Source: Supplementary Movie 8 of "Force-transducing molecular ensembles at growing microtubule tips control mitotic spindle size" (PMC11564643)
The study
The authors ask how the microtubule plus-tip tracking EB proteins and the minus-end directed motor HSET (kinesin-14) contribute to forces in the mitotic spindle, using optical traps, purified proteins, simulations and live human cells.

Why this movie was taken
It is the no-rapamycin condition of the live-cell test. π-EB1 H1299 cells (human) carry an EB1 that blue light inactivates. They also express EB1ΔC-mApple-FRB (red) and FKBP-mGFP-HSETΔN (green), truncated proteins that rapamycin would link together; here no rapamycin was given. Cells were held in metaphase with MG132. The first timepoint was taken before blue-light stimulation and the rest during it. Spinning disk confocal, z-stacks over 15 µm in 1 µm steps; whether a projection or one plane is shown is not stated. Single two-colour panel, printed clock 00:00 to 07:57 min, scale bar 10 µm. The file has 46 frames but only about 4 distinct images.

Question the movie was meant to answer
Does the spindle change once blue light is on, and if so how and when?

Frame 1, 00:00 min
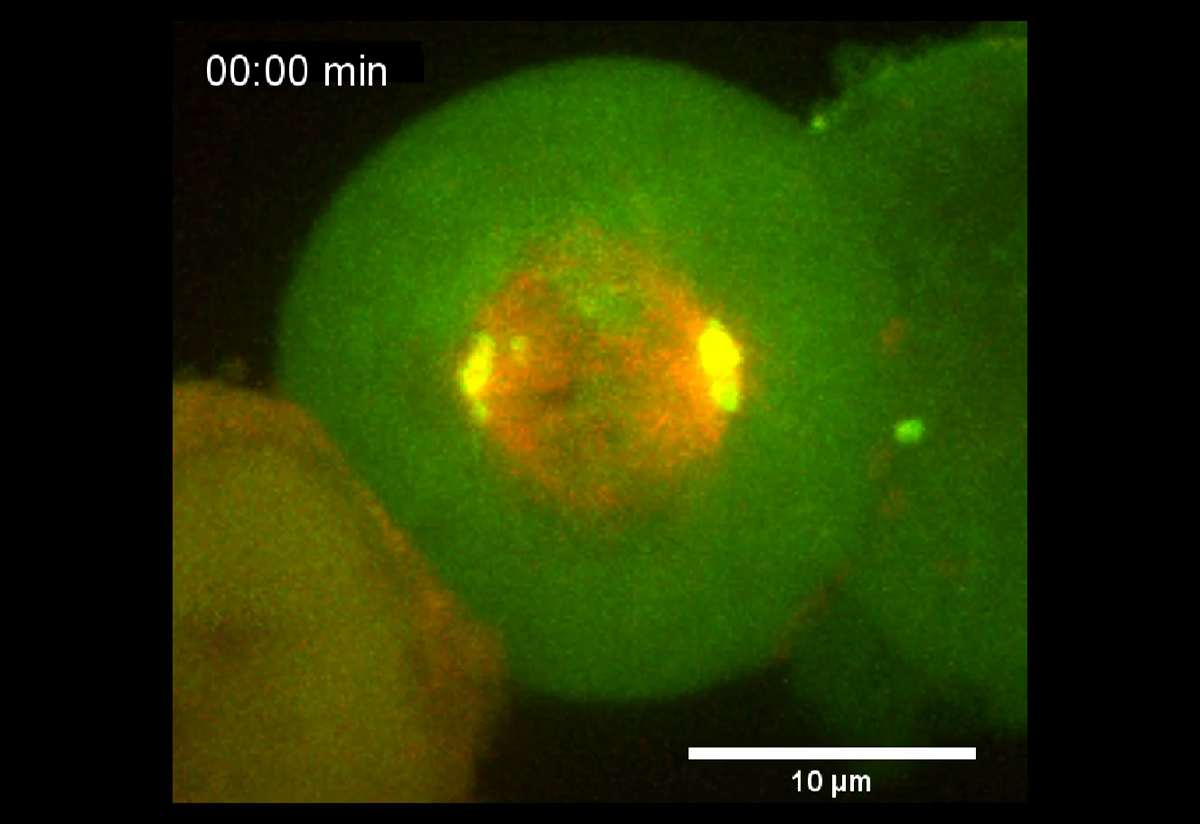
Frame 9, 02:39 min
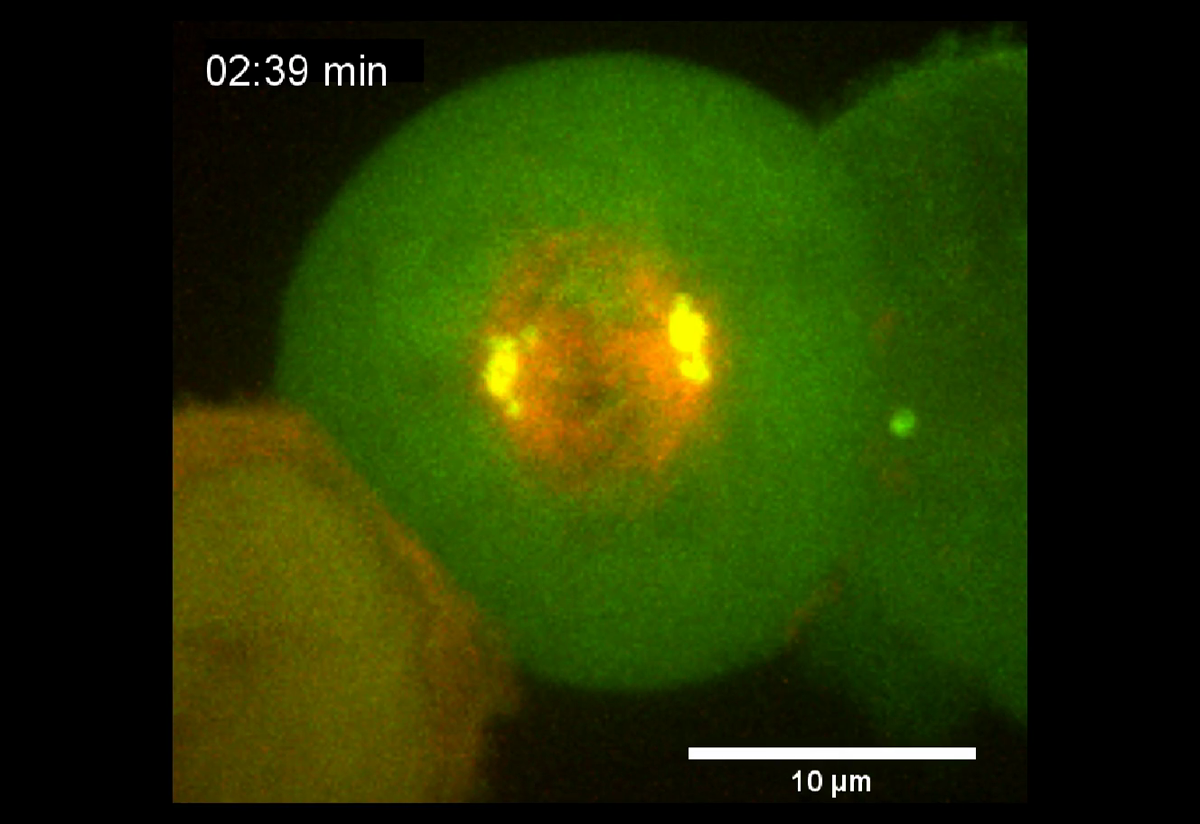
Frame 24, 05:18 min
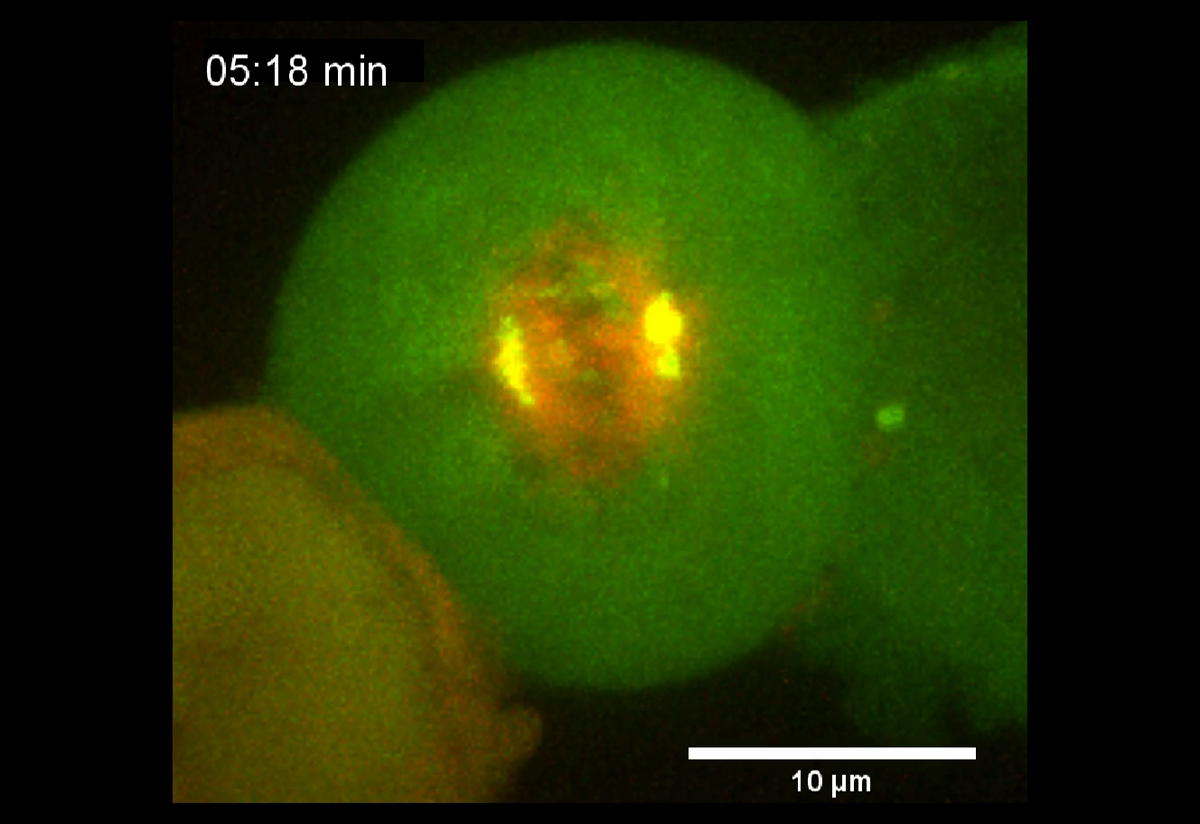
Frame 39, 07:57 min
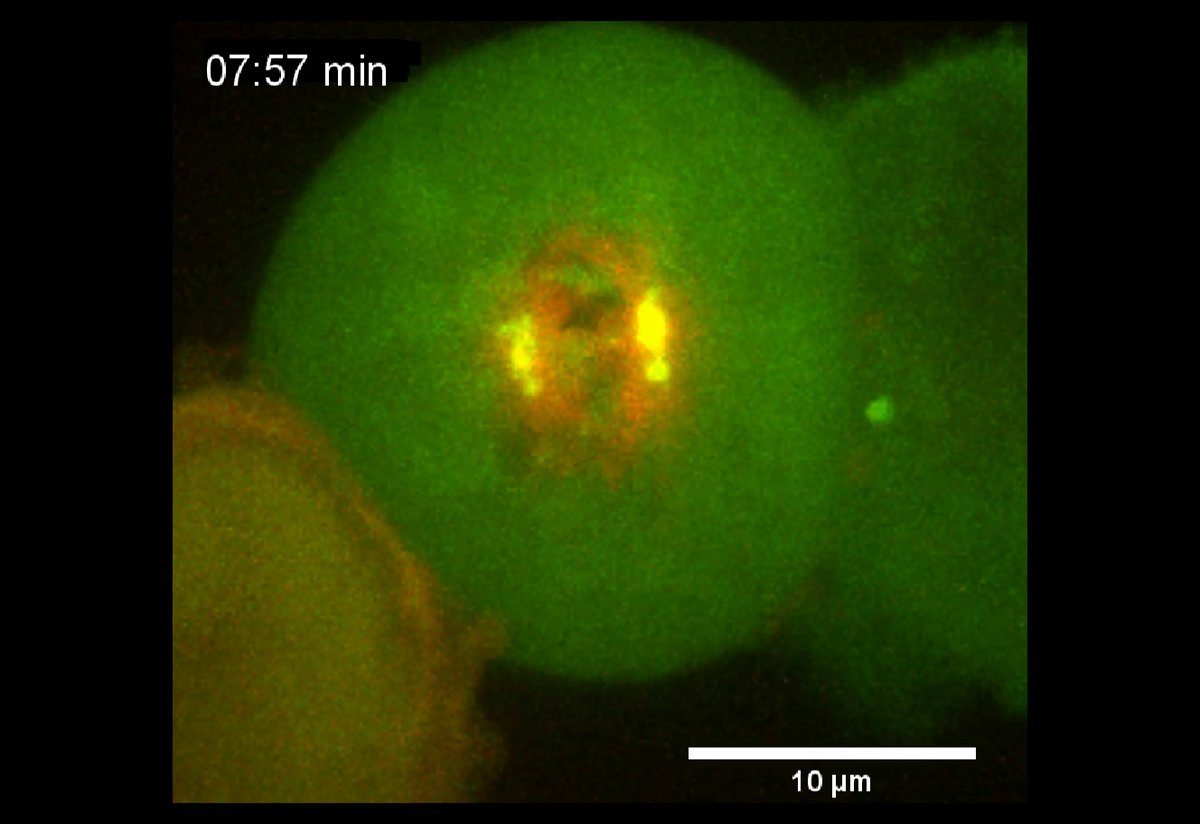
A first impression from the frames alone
The slowing of shortening comes mainly from one pole: the brighter pole nearly stops while the dimmer pole keeps moving in. Seen: the granule and the free edge of the cell drift together by about 1 µm, so either can serve as a reference. Relative to the granule, the dimmer pole (away from the granule) moves inward by about 1.1, 0.8 and 0.65 µm in successive intervals. The brighter pole moves about 0.9, 0.4 and 0.1 µm. The cell edge gives the same ranking. This revises the earlier note that both poles moved similarly up to 05:18. Inference: the two half-spindles lose support or meet resistance at different times, so a single whole-spindle force balance with rising resistance may be the wrong picture. The difference could come from unequal HSETΔN load, unequal residual cortical pulling, or a neighbour contact on the brighter-pole side.

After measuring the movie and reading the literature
Apparent one-sided spindle slowing depends on the landmark
In one shrinking spindle watched at four time points, one pole seems to stop first when measured against the cell, but landmarks inside the spindle disagree on which half stops shortening, so the movie does not show that one side slows first.

The test that would decide this finding, following both poles in 3D against the chromosomes in several cells, cannot be run. There is one cell, four images and no chromosome label. What follows concerns that cell only.

The spindle shortens from 8.4 to 6.6, 5.3 and 4.5 µm in the image plane, more slowly each time. The first reader proposed that the slowing is one-sided, with the brighter pole stopping first. The numbers are reproducible against the granule: dim pole 1.09, 0.79, 0.72 µm and bright pole 0.85, 0.45, -0.01 µm.

But the granule moves 1.05 µm left while the fitted cell centre moves about 0.3 µm. With the outline as reference, four of four measures make the bright pole the faster one in the first two intervals, one only marginally in the second. The statement that the cell edge gives the same ranking is therefore wrong for those intervals.

The last interval is different. Eight of eight references on the cell, its surroundings or the granule have the bright pole nearly still while the dim pole moves 0.6-0.9 µm. In the raw image the two poles move equally then (0.33 and 0.38 µm), and the cell shifts left around them. So the spindle is displaced relative to the cell, by an amount near the 0.1-0.2 µm error of each fitted cell centre.

Does one half of the spindle stop shortening? Three internal landmarks disagree. The flanks of the red spindle have the bright half shortening more in the last interval in 18 of 18 settings, and the dark gap in red in 26 of 30. Both are opposite to the reader. The dark zone in green supports the reader in 24 of 30. None is symmetric throughout, so I withdraw a claim of symmetric shortening that I first favoured. The half-spindle question is open, and the force interpretation has no support.

Movie 9 does not shorten and cannot test recurrence. It does show that a stray particle can create apparent opposite pole movements. Movie 7 is interphase.

Fig. 5 and Supplementary Fig. 5 give total spindle length only; Fig. 5b shows this same cell. Peer review does not touch the point. Whole-spindle displacement and return in human metaphase cells is known, as are unequal half-spindles. The original light-inactivated EB1 spindle study could not be opened.

Seen: a reference-dependent pole asymmetry and a late spindle-cell displacement. Untested: its cause. It gives no reason to give up a single whole-spindle force balance.

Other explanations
1) Half-spindles lose support or meet resistance at different times (reader). FOR: bright pole nearly still in 8 of 8 cell-frame references in the last interval; green dark zone, 24 of 30 settings. AGAINST: flank red 0 of 18 and red gap 4 of 30 settings agree; early ranking flips; raw frame equal. About 12%.
2) Unequal residual cortical pulling or a neighbour contact displaces the spindle late. FOR: same-sign displacement across cell references; neighbours on both sides. AGAINST: no cortical marker, size near outline error, n = 1. About 12%; this is a possible cause of the best reading rather than a contradiction of it.
3) Tilt in z or focus change altering projected positions. FOR: in-plane angle changes 1.4, 8.9, 10.9, 5.9 degrees; projection or plane not stated. AGAINST: cannot be measured here. About 8%.
4) Unequal HSETΔN load. FOR: bright pole has the larger green area. AGAINST: the paper says overexpressing the unlinked constructs does not change metaphase spindle sizes; one cell cannot test it. About 3%.

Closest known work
Nearest opened: PMC6037482 (passages read). Asymmetric light-induced cortical NuMA displaces the metaphase spindle in human cells (82.4% of 17) and the displaced spindle gradually returns toward the centre after light stops. Same: whole-spindle displacement inside a human metaphase cell; differs: deliberate pulling, no EB1 loss or shortening.
PMC4536468 (passages read): half-spindle length ratios in human metaphase cells are broadly distributed around 1. Same: unequal half-spindles are ordinary; differs: no acute shortening.
PMC11564643 (source, passages read): same cell; no per-pole data.
Dema et al. 2022 (cited in Supplementary Fig. 5; original π-EB1 spindles): not found in the searchable corpus, not opened; per-pole data there cannot be excluded.
Left as new: nothing demonstrated.

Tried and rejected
My first reading, shortening about the spindle's own middle, was tested with three internal landmarks and not upheld: they disagree with one another and none is symmetric throughout. The red body centroid was tied to the poles and is not independent evidence, so I dropped it.
Granule as a fixed point: drifts 1.05 µm left while the fitted cell centre drifts about 0.3 µm. Lower-left neighbour and upper-right notch: move independently (+1.0, +0.9 µm).
Movie 9 check: a debris particle outside the cell gives 0.35 µm RMS false axial midpoint wander per interval against 0.04 µm in the raw frame. This shows that a single particle can manufacture opposite pole motions; it does not validate the raw frame in Movie 8, where the cell visibly drifts.
Unrunnable: plate tracking, z tilt, focus, more cells.

